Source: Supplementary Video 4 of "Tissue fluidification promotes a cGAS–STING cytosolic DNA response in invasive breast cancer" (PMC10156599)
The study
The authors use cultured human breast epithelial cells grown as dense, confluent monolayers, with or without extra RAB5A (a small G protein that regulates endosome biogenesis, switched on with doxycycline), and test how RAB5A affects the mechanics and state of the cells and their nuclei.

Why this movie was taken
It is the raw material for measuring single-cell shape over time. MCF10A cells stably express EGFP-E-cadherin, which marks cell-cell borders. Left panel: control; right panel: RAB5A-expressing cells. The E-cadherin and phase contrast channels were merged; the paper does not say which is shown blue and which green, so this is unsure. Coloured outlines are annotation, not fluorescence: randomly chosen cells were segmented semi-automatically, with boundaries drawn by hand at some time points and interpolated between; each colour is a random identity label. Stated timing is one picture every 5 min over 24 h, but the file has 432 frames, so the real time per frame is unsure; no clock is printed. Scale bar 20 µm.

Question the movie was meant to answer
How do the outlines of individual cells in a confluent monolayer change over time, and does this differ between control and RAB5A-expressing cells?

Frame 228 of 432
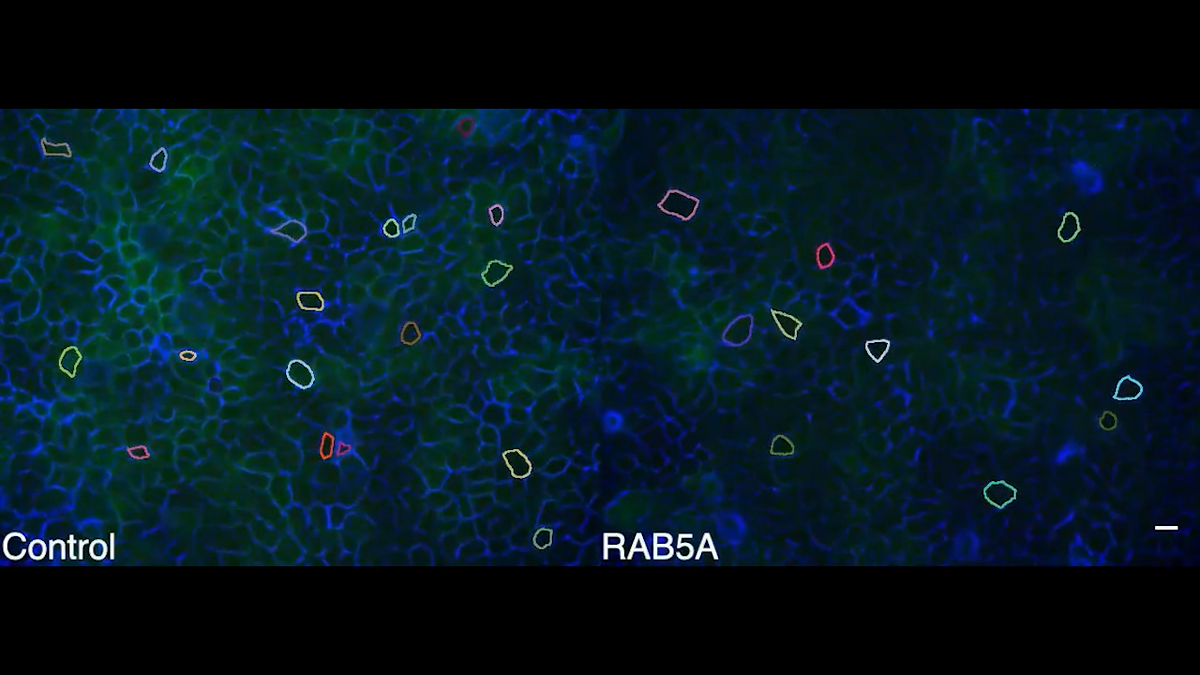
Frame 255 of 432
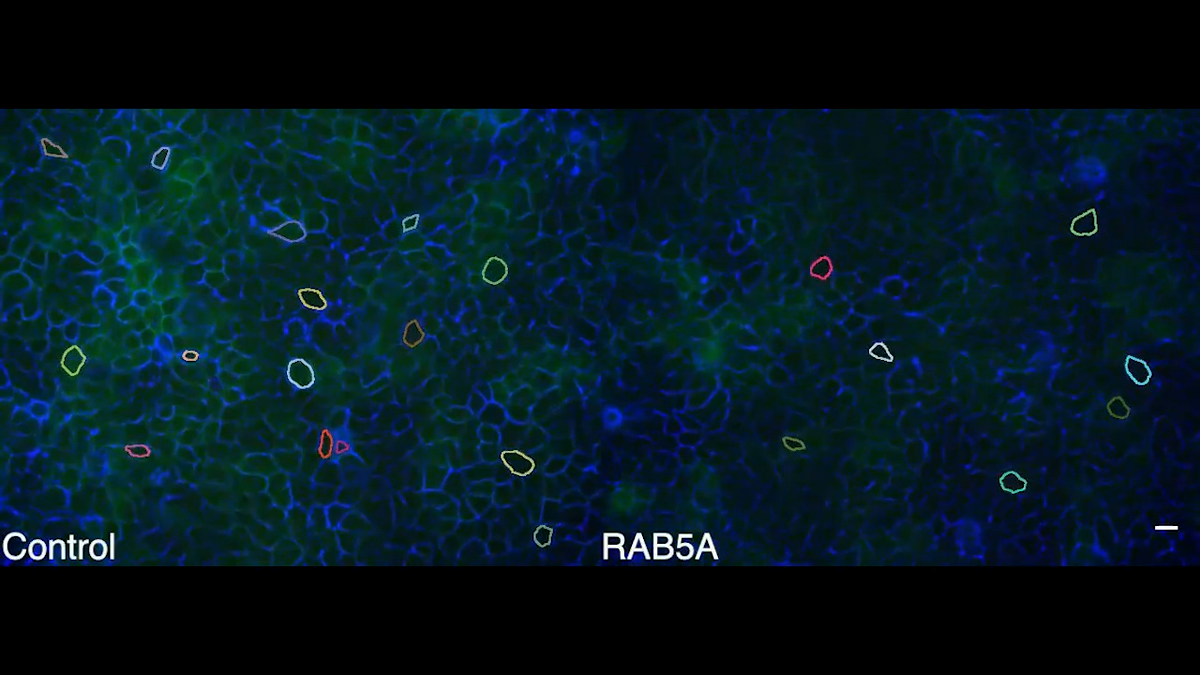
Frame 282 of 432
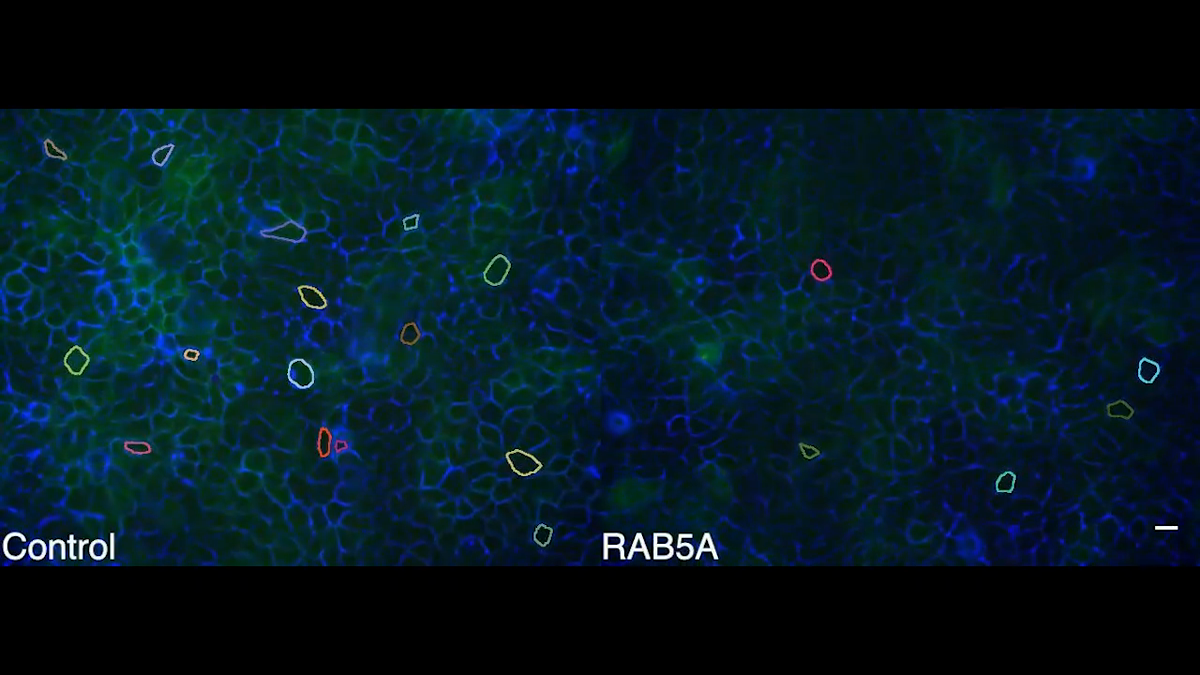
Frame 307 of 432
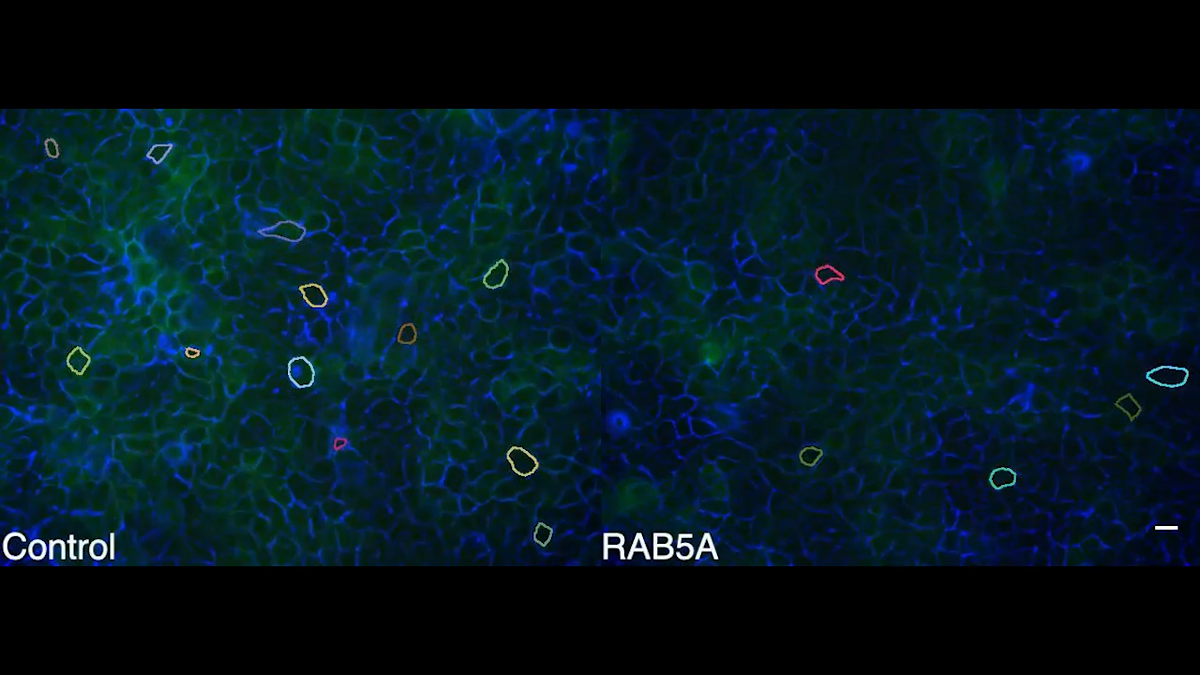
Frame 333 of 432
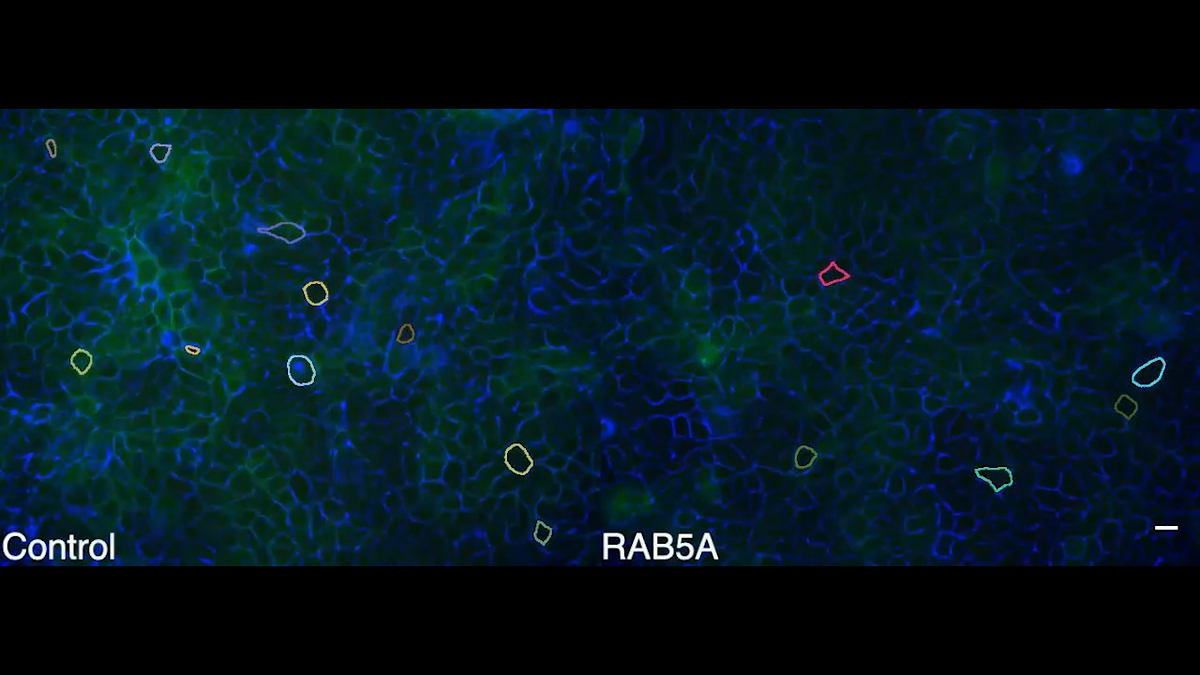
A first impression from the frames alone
Control borders progressively converge into a large, persistent radial rosette. Borders are polygonal early on. From roughly frame 228, and strongly by 307, cells around a bright focus become narrow and point toward it, and the pattern remains at the end. It spans several cells and does not resolve over about 100 frames, unlike what is expected of a brief extrusion rosette. I infer sustained inward contraction, piling or slow multilayering inside a sheet otherwise described as caged. Jammed cells may therefore still build organised long-range stress.

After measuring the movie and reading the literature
One slow starburst in a control cell sheet
In one control sheet of breast cells, borders around one cluster turned to point at it during the last hours of the movie and stayed so to the end; the cause is untested, and the sheet around it shrank no more than elsewhere in the period for which strain was measured.

Two limits come first. The tests that would establish piling (z-stacks, layer counts) or stress (myosin, laser cuts) cannot be run on this movie. The strain test that could be run, over frames 228-385, came out against extra shrinkage at the focus, and was not run for the last 40 frames.

What is seen is one structure in one control field. Beside a bright ridge in the left part of the sheet, borders become drawn out and point at the ridge, mainly as a left-side fan next to a hazy rounded body. In the blue channel a score of how radial the borders are stays at 0.08-0.20 until frame 307, then climbs to 0.39 at frame 428. It is the control panel's highest point from 345, and exceeds everything in the RAB5A panel at 385, 408 and 428. All sectors join only from 385. The onset is thus about frame 345-365, later than first stated, and the clear pattern lasts roughly the final 4 h if 288 pictures were stretched to 432.

Several measurements weaken it. RAB5A is slightly higher at frame 365. Chance peaks elsewhere reach 0.31-0.37 in blue at frame 5. With smaller or larger rings the focus is not always first. Green rises less and is never the panel maximum. Chance alignment at a hand-picked site therefore remains open.

The proposed contraction is not shown. Left-hand material moves towards the focus while right-hand material moves away. Hoop shrinkage matches the sheet mean, near the 36th percentile, while a planted 10% contraction was found; areal strain agrees. Yet during 396-428 displacement is inward on both sides, at the 83-90th percentile, so a late or small contraction is possible.

Local crowding or piling is my leading guess, at 40%. The cluster is bright in green from frame 3, the whole sheet compacts, and dense control sheets of a related line gather bright clusters. Against it, the focus does not compact more than its surroundings, and sharpness changes disagree between channels and are confounded by outlines. I no longer use them as evidence of height.

The structure does not appear in Fig. 2, made from this movie, in Extended Data Fig. 2, or in the searched text and supplement. The nearest paper opened, PMC13768340, describes scattered multilayer sites in MDCK sheets. What is left as new is a single unreplicated starburst (0 of 3 other movies opened show one), with its cause untested.

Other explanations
1. Chance radial alignment at a site picked after the fact: about 25%. For: n = 1; peaks elsewhere reach 0.31-0.37 in blue and 0.55 in green; rank depends on ring size and channel. Against: a steady rise at one place, and highest of both panels at 385, 408 and 428 with the 60 px ring.
2. Local active inward contraction: about 20%. For: left material moves towards the focus by 6.6-7.2 px over 228-385; over 396-428 inward displacement is positive on both sides, 83-90th percentile. Against: over 228-385 right-hand material moves away by 1.8 px, and hoop and areal strain are ordinary while a planted 10% contraction was found. A contraction of a few percent, an apical one, or one after frame 385 is not excluded. Stress tests (myosin, laser cuts) cannot be run.
3. Haze, defocus or centre brightness making apparent spokes: about 15%. For: falling blue sharpness, weaker green result. Against: discrete spokes several cells long, visible in the merged frames; local contrast normalisation in the score.
4. Ordinary brief extrusion rosette: small; the pattern builds for hours and does not resolve.

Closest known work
PMC13768340 (opened) is the nearest. Same: dense epithelial sheets form scattered local multilayer sites, and its geometry model places first neighbours radially around a delaminating cell. Differs: MDCK on collagen gel, 3D imaging; the passages read show no lasting starburst. Left as new: one late, lasting starburst in a control MCF10A sheet, if it is real and if it is piling.
Abstract only: PMC8478414, radial alignment in confined fibroblast sheets of low motility, at the pattern boundary. PMC12571905, crowding-driven extrusion of single cells. PMC10690596, fluid-filled domes in confluent epithelia.
PMC10156599, the source (opened): converging flow in RAB5A sheets.

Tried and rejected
A first displacement script gave no output, replaced in a check. A check stopped early, so RAB5A late and green areal strains are missing; green hoop strain came from a check. Plain inward displacement was set aside as the main test because flow past the focus biases it, but its late positive values are reported. The claimed onset at 228/307 was rejected. Outlines were masked for orientation and strain, not for sharpness or brightness, so the earlier argument that the focus blurs faster because it rises was dropped. The earlier verdict of "not supported" was changed to "cannot tell", because piling and multilayering were never tested. All 40 calls are used; no missing test could be added.

